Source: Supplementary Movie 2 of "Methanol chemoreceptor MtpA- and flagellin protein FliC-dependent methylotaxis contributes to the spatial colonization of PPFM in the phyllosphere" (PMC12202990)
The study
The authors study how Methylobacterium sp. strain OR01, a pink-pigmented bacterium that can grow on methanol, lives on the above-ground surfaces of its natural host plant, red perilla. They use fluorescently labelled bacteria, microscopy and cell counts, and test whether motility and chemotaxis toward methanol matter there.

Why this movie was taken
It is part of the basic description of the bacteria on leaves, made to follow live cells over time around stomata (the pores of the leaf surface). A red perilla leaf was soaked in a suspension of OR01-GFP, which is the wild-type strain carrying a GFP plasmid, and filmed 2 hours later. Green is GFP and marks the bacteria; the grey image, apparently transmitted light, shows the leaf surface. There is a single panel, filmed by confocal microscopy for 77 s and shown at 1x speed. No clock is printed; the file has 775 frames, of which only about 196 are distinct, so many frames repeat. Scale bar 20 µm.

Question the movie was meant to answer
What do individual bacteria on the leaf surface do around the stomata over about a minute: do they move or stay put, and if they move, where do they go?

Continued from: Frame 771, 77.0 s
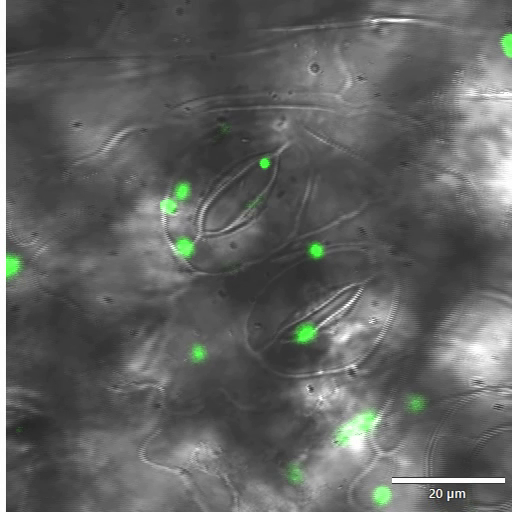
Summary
On this perilla leaf, most OR01 cells sit attached or trapped, while a mobile minority travels over the surface and probably enters a stoma. One cell approaches the upper pore, crosses its tip by 5.6 s and is lost within its outline by about 7.6 s. Three others creep along the adjoining guard cell at mostly 0.3-0.5 µm/s. Two, apparently linked, pivot toward the pore at about 40 s, straddle the rim at 44.6 s, then disappear one after the other by about 49 s. The third follows the guard cell border, turns poreward and is lost by about 71 s. All use the same pore tip and vanish within about a second, while stationary cells dim only gradually over the film, so they probably moved deeper. The pauses, turns and bursts of about 4 µm/s near the pore are plausibly flagellar. The slow creep alone is not diagnostic: E. coli in a companion film creep at about 0.3-0.7 µm/s, mostly in one direction, as if carried by the water film. Methanol leaves plants through stomata (PMC8069551), and a related Methylobacterium shows chemotaxis toward methanol (PMC10613068), but no methanol was measured here.

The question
The movie answers this partly. Most bacteria stay put, including those at the pore tip and lower slit, while four near the upper stoma move to its pore and vanish inside its outline (4.6-7.6 s, 39.8-49.0 s, 64.0-71.0 s). Not every mover is bound for a pore: a cell at the field's edge creeps about 6 µm before leaving view by 12 s, and the one between the stomata slides a few micrometres and stops. By 77.0 s the lower guard cell has lost all its creeping bacteria and none has reappeared. Entry is the likeliest reading, and a companion z-stack of another stoma shows OR01 signal continuing beneath the pore, but this single focal plane does not show depth or destination. Nothing is seen entering the lower stoma. With one leaf area and four entrants, and no matched non-motile or chemotaxis control on a leaf, the movie cannot establish attraction to methanol or exclude local flow.

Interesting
1. All four cells enter at one tip of the wider pore. Wall grooves, local flow or a chemical outlet could guide them. The shared site is clear in this film, but its generality is unknown. Tracking many stomata of measured aperture with wild-type, non-motile and chemotaxis-deficient cells plus inert beads would separate these causes.

2. Two cells creep in lead-and-follow cycles (11.0-30.6 s) and enter nearly together, yet at the rim the front crosses alone about a second before the rear. Sticky polymer or incomplete separation may link them, but the link must be loose or break at entry. I am only moderately confident of it. Membrane and polymer stains with faster imaging would test it.

3. The pore-tip resident stays while four cells pass it, so arrival and attachment may be separate steps. That it stays is clear; whether it is stuck, dead or non-flagellated is unknown. A viability stain, flagellar labelling and longer z-stacks would show its state and whether the entrants later settle inside.

